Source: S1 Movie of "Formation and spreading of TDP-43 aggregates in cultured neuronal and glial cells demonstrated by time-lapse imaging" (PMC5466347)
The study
The authors use adenoviruses to express fluorescently tagged human TDP-43, a DNA/RNA-binding protein linked to ALS and frontotemporal lobar degeneration, in neurons and glia differentiated from an adult rat neural stem cell line (1464R). They film living cells with or without the proteasome inhibitor MG-132.

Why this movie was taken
It is the condition without MG-132, for comparison with treated cells. Neurons derived from 1464RTBB3pEGFP cells express EGFP (green) from the tubulin beta III promoter. Two days before imaging they were transduced with DsRed-tagged full-length wild-type TDP-43 and a DsRed-tagged C-terminal fragment (residues 208-414); both are red, so colour cannot tell them apart. Single merged view, wide-field DeltaVision fluorescence, deconvolved. One frame every 15 min; the printed clock runs from 0 to about 58 h. Fresh medium was given just before imaging. Scale bar 15 µm.

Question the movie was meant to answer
Without proteasome inhibition, where is the red TDP-43 signal in these neurons, does its distribution change over time, and what happens to the cells?

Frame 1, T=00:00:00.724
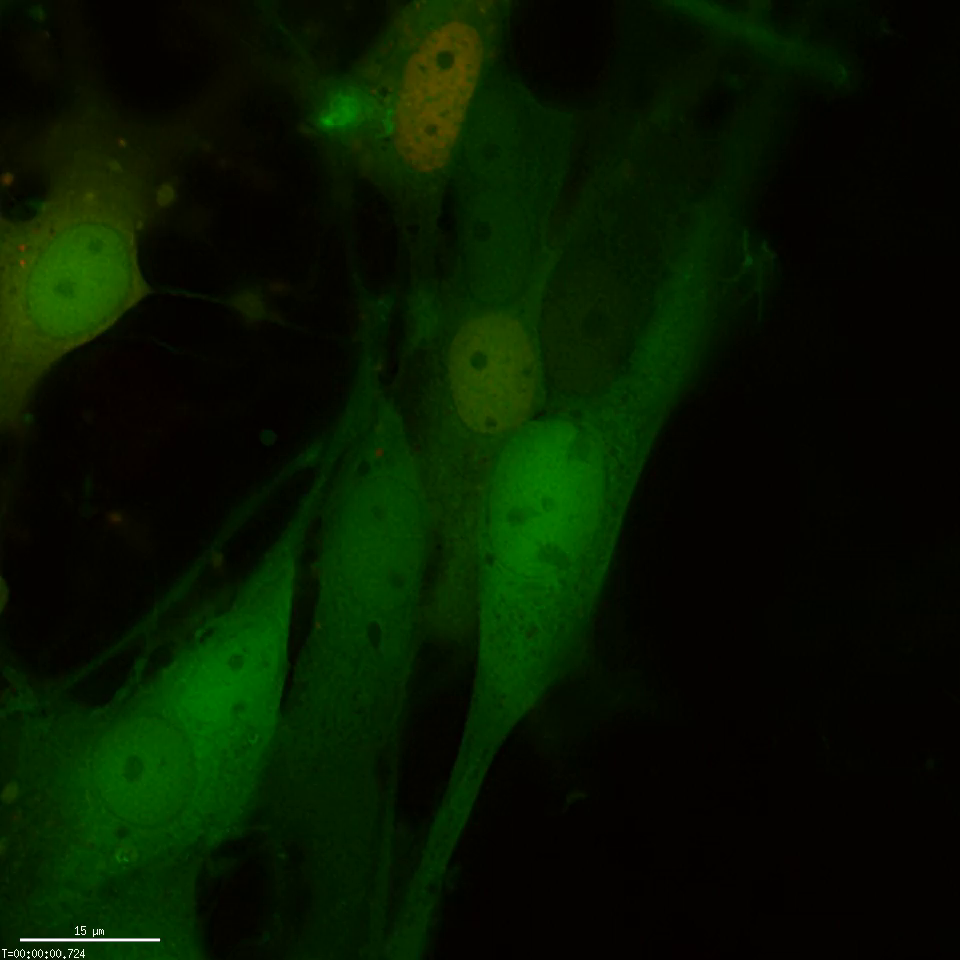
These are rat neurons differentiated from a neural stem cell line. The tubulin beta III promoter is active in them, so EGFP fills their tapered cell bodies and processes and, being small enough to cross nuclear pores, their nuclei too. TDP-43 normally shuttles between nucleus and cytoplasm but stays mostly nuclear, where it binds RNA and regulates splicing. The 208-414 fragment lacks the nuclear localization signal and the first RNA-binding domain but keeps the aggregation-prone C-terminal region; in neuroblastoma cells it forms compact cytoplasmic inclusions while full-length protein stays nuclear [PMC2941488]. The proteasome helps clear both proteins, and here it is left working. The movie therefore asks whether neurons carrying this load keep TDP-43 in place and survive.

At the start, the neurons differ widely in DsRed-TDP-43. Two concentrate it in the nucleoplasm and exclude it from nucleoli, as expected of full-length protein; one of these nuclei is finely granular and over twice as DsRed-rich, the other smoother. A third neuron, at the edge of the group, holds DsRed about equally in its cytoplasm and nucleus, with a few small puncta. That cell probably holds proportionally more fragment, though the shared tag cannot prove it. The other neurons show little DsRed. Cell bodies and nuclei look intact, and no large cytoplasmic aggregates are evident.

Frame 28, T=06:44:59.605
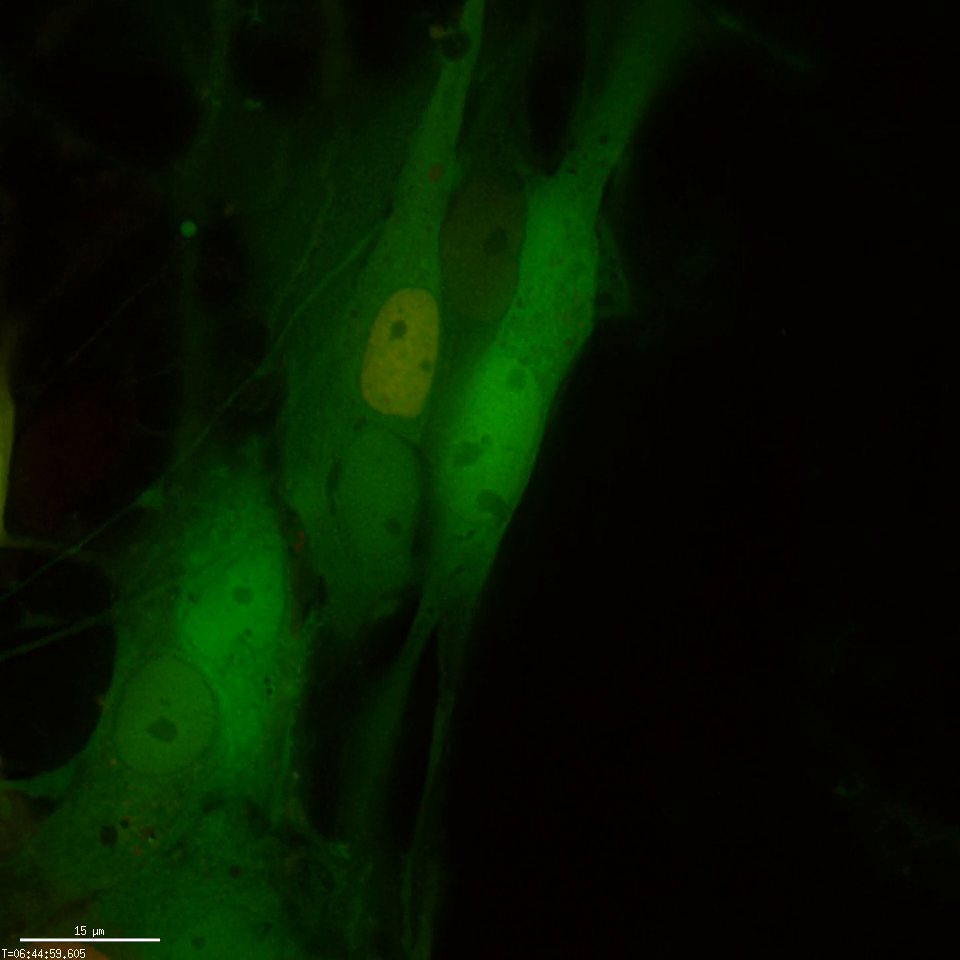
Without proteasome inhibition, the central neuron accumulates DsRed-TDP-43 in its normal compartment while it moves and remodels. Its nuclear DsRed rises by roughly 70% over these hours while its EGFP rises by only about a quarter, so adenoviral expression is probably still building and newly made full-length protein is being imported. It stays excluded from nucleoli even as the nucleus narrows and the cell body forms a long tapered process; the slight narrowing is too small to explain the rise. Two neighbouring nuclei that began with little DsRed also show more, though a change in focus could add to this.

A few small DsRed puncta lie in the cytoplasm, one in the central neuron's process and others beside vacuoles near a lower nucleus. They may be small assemblies or lysosomes, and none grows into a large inclusion.

The strongly EGFP-positive neuron stretches along its neighbours. The granular-nucleus neuron leaves the field, so its fate is unknown, and the edge neuron with cytoplasmic DsRed is nearly out. One weakly labelled cell contracts and rounds up by about 2:15, lifts out of focus from about 3:30 and is lost by 4:30; division, detachment or death are all possible.

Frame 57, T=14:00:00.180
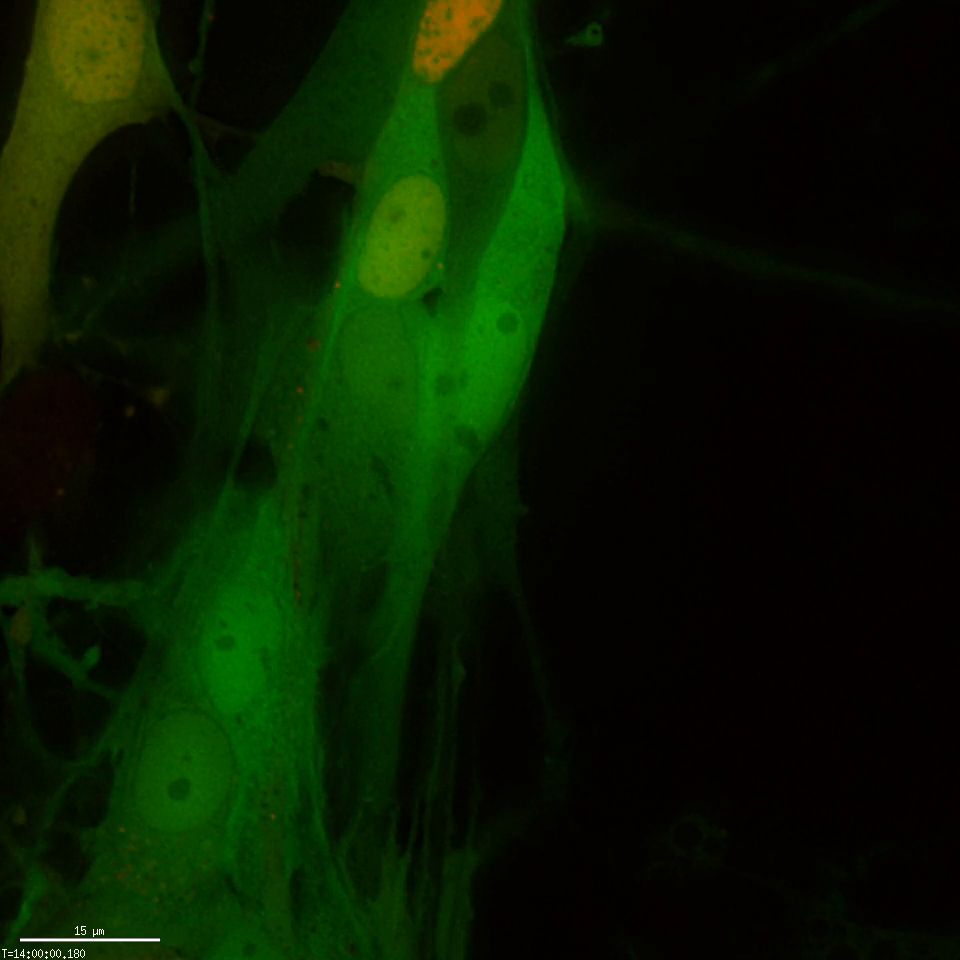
Over these seven hours the neurons stay motile and intact, and the central one holds its nuclear DsRed-TDP-43 steady. Its group moves forward until about 9 to 10 h, then partly returns, while the lower neurons hold their place. The strongly EGFP-positive neuron shortens ahead of a thin trailing process, then elongates again, so these are reversible shape changes, probably cytoskeleton-driven.

The central nucleus becomes less DsRed-rich relative to EGFP, but only because its EGFP climbs by about a third; its DsRed signal stays level and its cytoplasm gains none. New TDP-43 is probably now balanced by turnover, bleaching or both, and there is no sign of leakage.

The edge neuron with cytoplasmic DsRed, never fully out of view, moves back in. Its granular nucleus now holds about twice the DsRed signal of its cytoplasm instead of a similar one, which fits continuing import, although focus could contribute. Two strongly DsRed-positive nuclei with dark gaps show how uneven the load is: one at the edge of the lower group from about 7 to 13 h, the other beside the central neuron from about 13 h, probably the granular-nucleus neuron that left on that side.

Small puncta line a process beside the central neuron, perhaps in lysosomes or small assemblies, without forming a large inclusion.

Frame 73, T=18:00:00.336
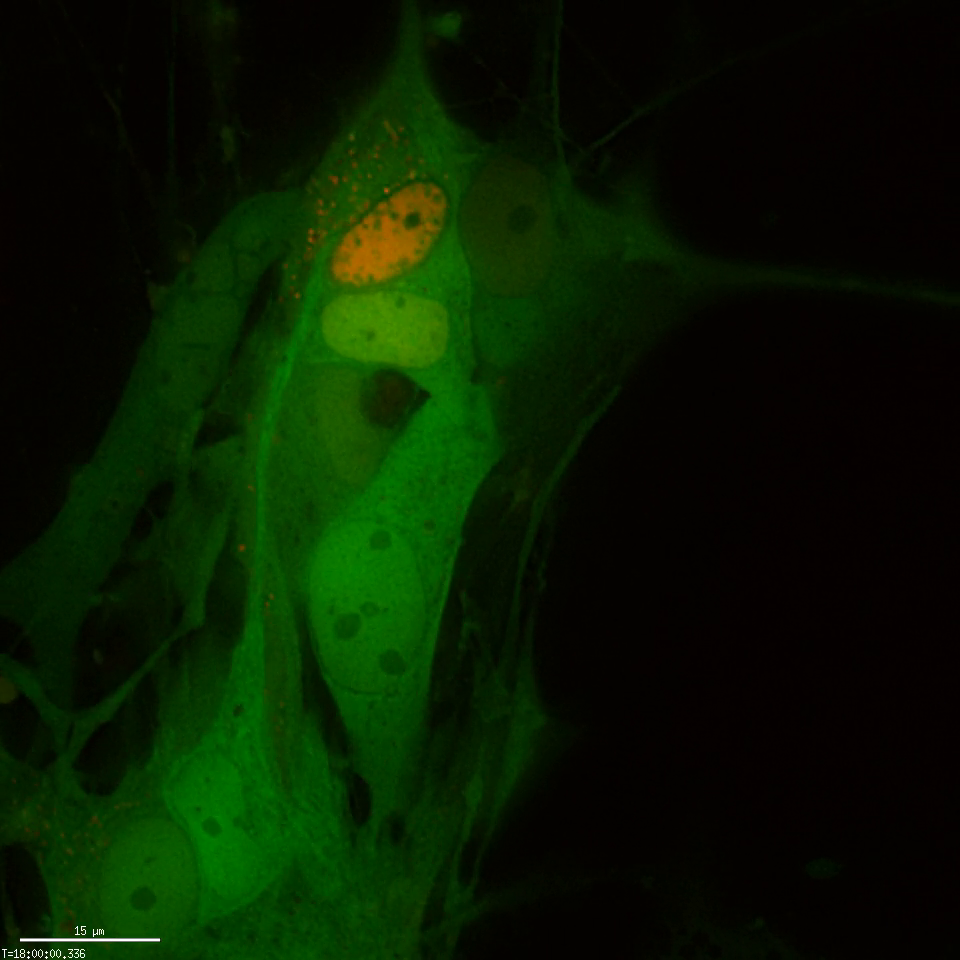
The neurons stay alive and motile, and one heavily loaded cell now shows DsRed-TDP-43 in two places. As it follows the central neuron into the field, its nucleus remains packed with DsRed except in nucleoli and small gaps, while many discrete puncta crowd the cytoplasm on one side of it. They may be fragment assemblies or DsRed cargo in lysosomes; the shared tag cannot say which. They came into view with the cell, so they need not be new, and they do not merge into a large inclusion.

From about 15 h, a round body that excludes EGFP presses into the central nucleus, slips past it within about 1.5 h and lodges beside the next nucleus. It could be a vacuole, engulfed material or an unlabelled cell. The central nucleus rounds out again, now lying crosswise, and keeps its DsRed, so the squeeze caused no obvious leakage.

The strongly EGFP-positive neuron travels back along the group, its cell body broadening. The diffuse-DsRed neuron leaves the field.

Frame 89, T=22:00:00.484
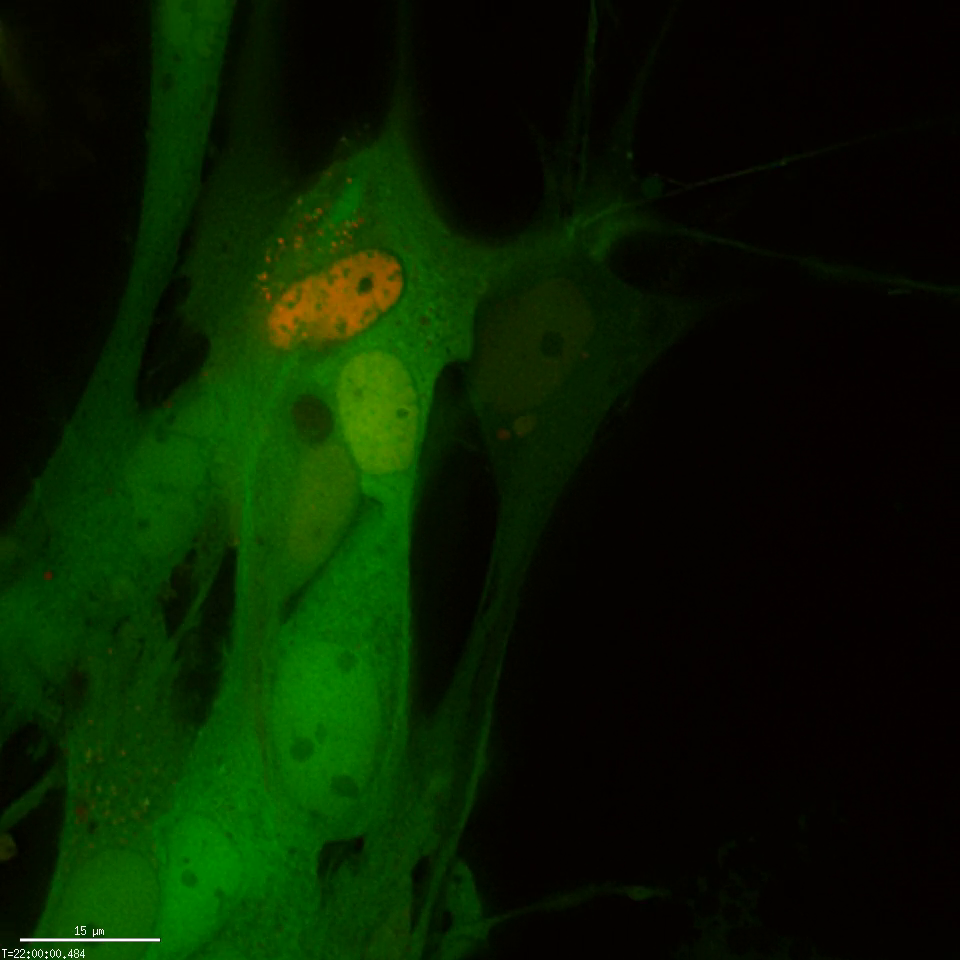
The neurons keep DsRed-TDP-43 in their nuclei while they rearrange, so mechanical strain still produces no visible leakage. The central nucleus swings from crosswise to lengthwise within about 1.25 h, then holds that orientation, probably turned by cytoskeletal forces or by room opening beside it. The heavily loaded nucleus turns upright, then tilts back and lengthens. Its cytoplasmic puncta stay crowded on the same side without merging, which suggests a stable pool rather than a growing inclusion.

The round body persists beside the weakly labelled nucleus, which tapers away from it. It excludes EGFP yet looks faintly DsRed-positive. DsRed resists acid better than EGFP, so a degradative vacuole is plausible, though out-of-focus light could contribute.

From about 20 to 21 h, the neighbouring neuron with a dim DsRed nucleus separates from the group along its lower side, leaving a widening gap. A few DsRed bodies become clearer in its cytoplasm; they may simply have come into focus. No cell visibly dies.

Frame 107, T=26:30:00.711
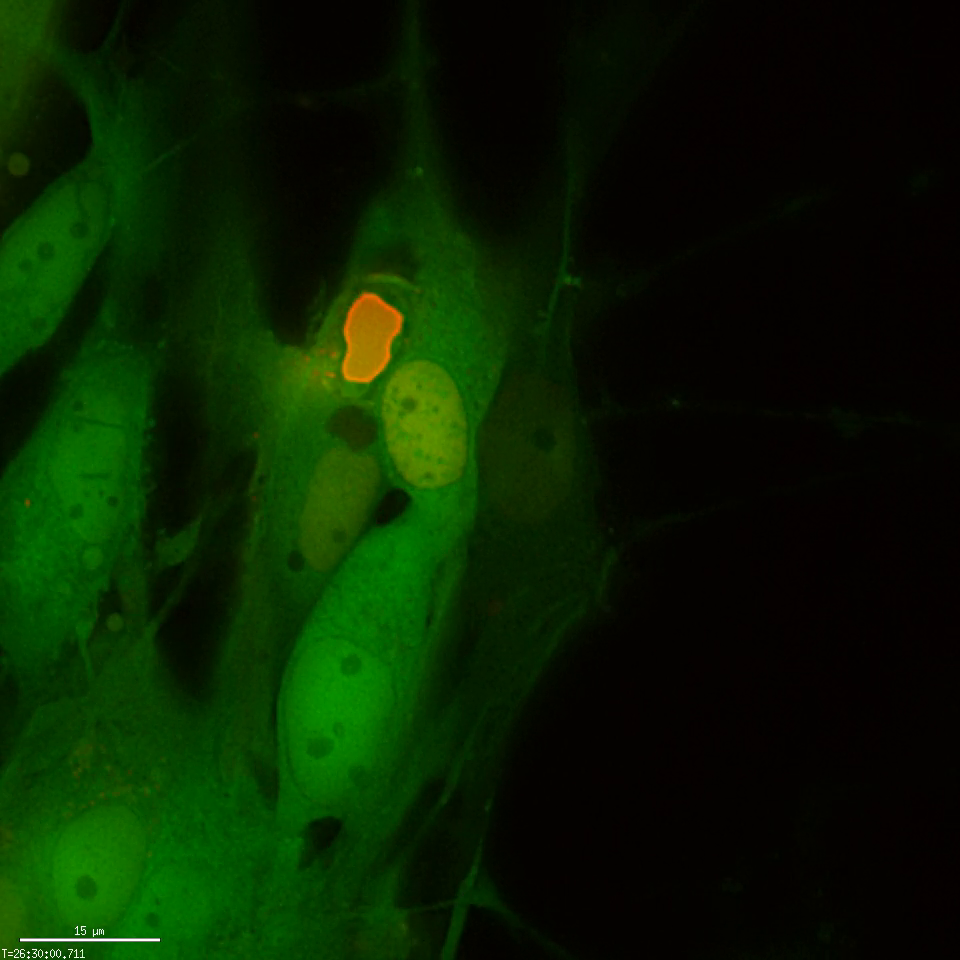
TDP-43 condenses inside the most heavily loaded nucleus for hours, and then that neuron begins to collapse, probably the start of cell death, even without proteasome inhibition. Around 22:30 to 23:00 small TDP-43-poor gaps are still scattered, but they coarsen and gather along the nuclear edge around a solid TDP-43-rich core. EGFP fills these gaps and the nucleus keeps its oval outline until about 26:00, so TDP-43 is pulling away from the periphery within an intact-looking nucleus. By 26:15 it is one jagged mass, and by 26:30 a compact, angular body about 60% of its area half an hour to an hour earlier, with no visible nucleoli. This resembles pyknosis, in which chromatin condenses. The DsRed here is bright enough to saturate, so its bright rim need not be real. TDP-43 stays largely trapped inside rather than flooding the cytoplasm, which draws in with its puncta; they had not fused into a large inclusion.

High TDP-43 load is a plausible cause: in other work its overexpression causes apoptosis in neural progenitors and immature neurons [PMC5970242]. Viral or light stress could contribute, and one cell cannot separate them.

Its neighbours remain intact. The central nucleus gains over a third more DsRed and develops more TDP-43-poor gaps. The dim-nucleus neuron moves back against the group, so its earlier separation was reversible.

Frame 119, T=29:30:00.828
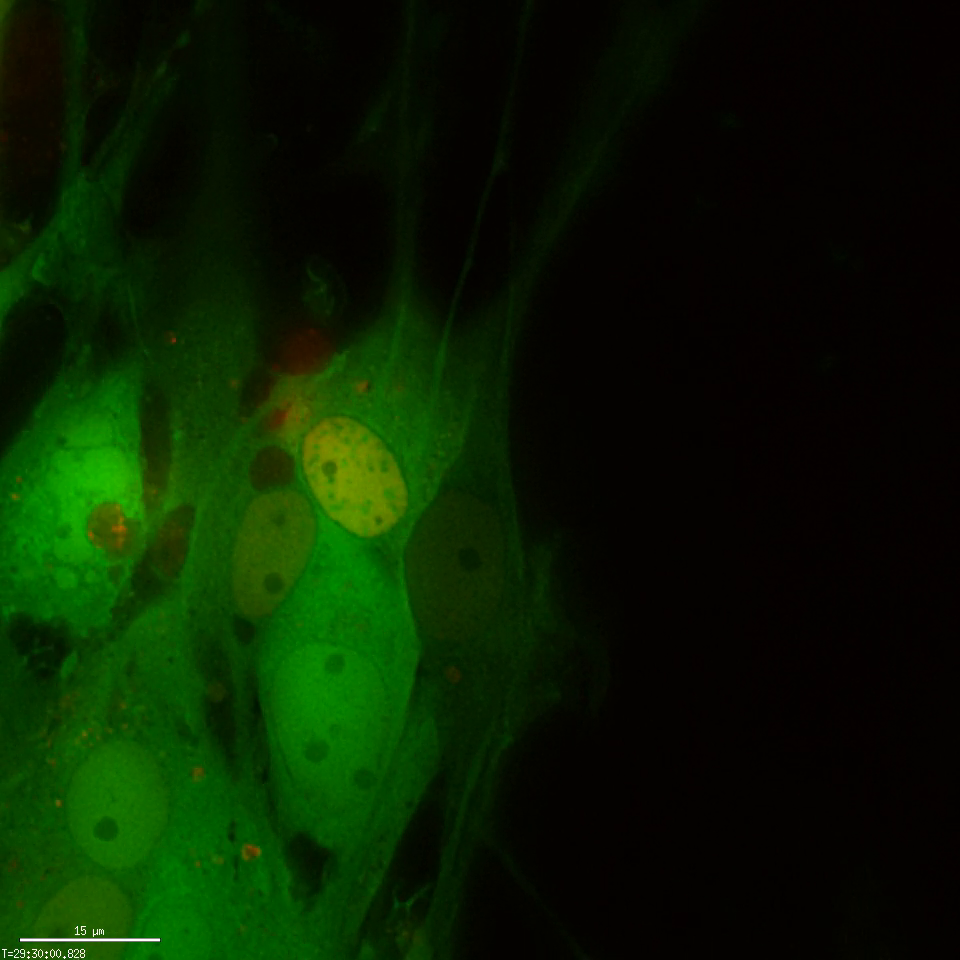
The most heavily loaded neuron completes its collapse within about three hours, in a sequence resembling apoptosis. Its shrunken nucleus rounds up by 27:00, then gives way to separate irregular DsRed-rich bodies by 27:30. By 28:00 no solid nucleus remains in view: DsRed puncta bead the remnant's vacuolated cytoplasm and a thin strand, probably a retracting process. A compact ball, rich in both DsRed and EGFP, forms by 29:00. By 29:30 a dim, EGFP-poor sphere lies near its place, so the ball probably lost its contents or was swapped for other debris by movement or focus. The puncta become conspicuous only after the nucleus collapses, so they may be released nuclear TDP-43 as well as the earlier pool.

Other DsRed-positive, EGFP-poor bodies now lie among the neighbours, one with bright puncta overlapping the adjacent neuron. They may be engulfed debris in which acid has quenched EGFP but spared DsRed. That neuron abruptly becomes EGFP-brighter, rounded and vacuolated, possibly stressed or dying itself. The central nucleus, right beside the death, stays intact and keeps gaining DsRed, so death does not spread indiscriminately.

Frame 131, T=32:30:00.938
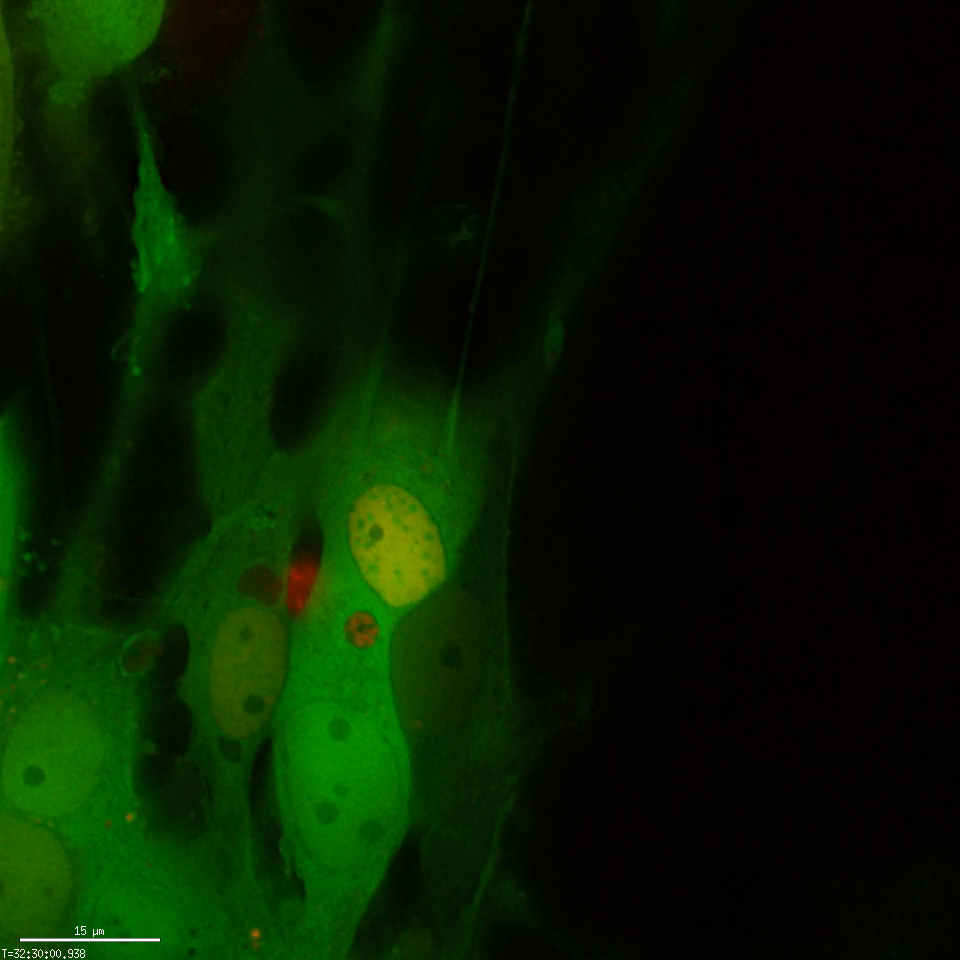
The neurons next to the dead cell are probably handling its debris while keeping their own TDP-43 nuclear. The rounded, vacuolated EGFP-bright neuron blebs at its edge at 30:00, looks smoother by 30:30, then is again vacuolated and irregular while holding a large DsRed body studded with puncta. A smaller body sits nearer its edge, so the large one is probably a separate engulfed body rather than a growing inclusion. The cell is still intact when it leaves the field around 32:00 to 32:30: stress is clear, death is not.

Blurred DsRed material beside the central nucleus sharpens by 32:00 into a compact mass between two neurons. By 32:30 a round, DsRed-speckled body appears in the EGFP-rich cytoplasm below that nucleus. A phagosome fits, but autophagy, aggregation or a focus shift could also explain its sudden appearance.

The central nucleus shifts with its group yet keeps its DsRed and gaps. Spaces open between neighbours, and a ragged EGFP-positive process, perhaps retracting, persists above.

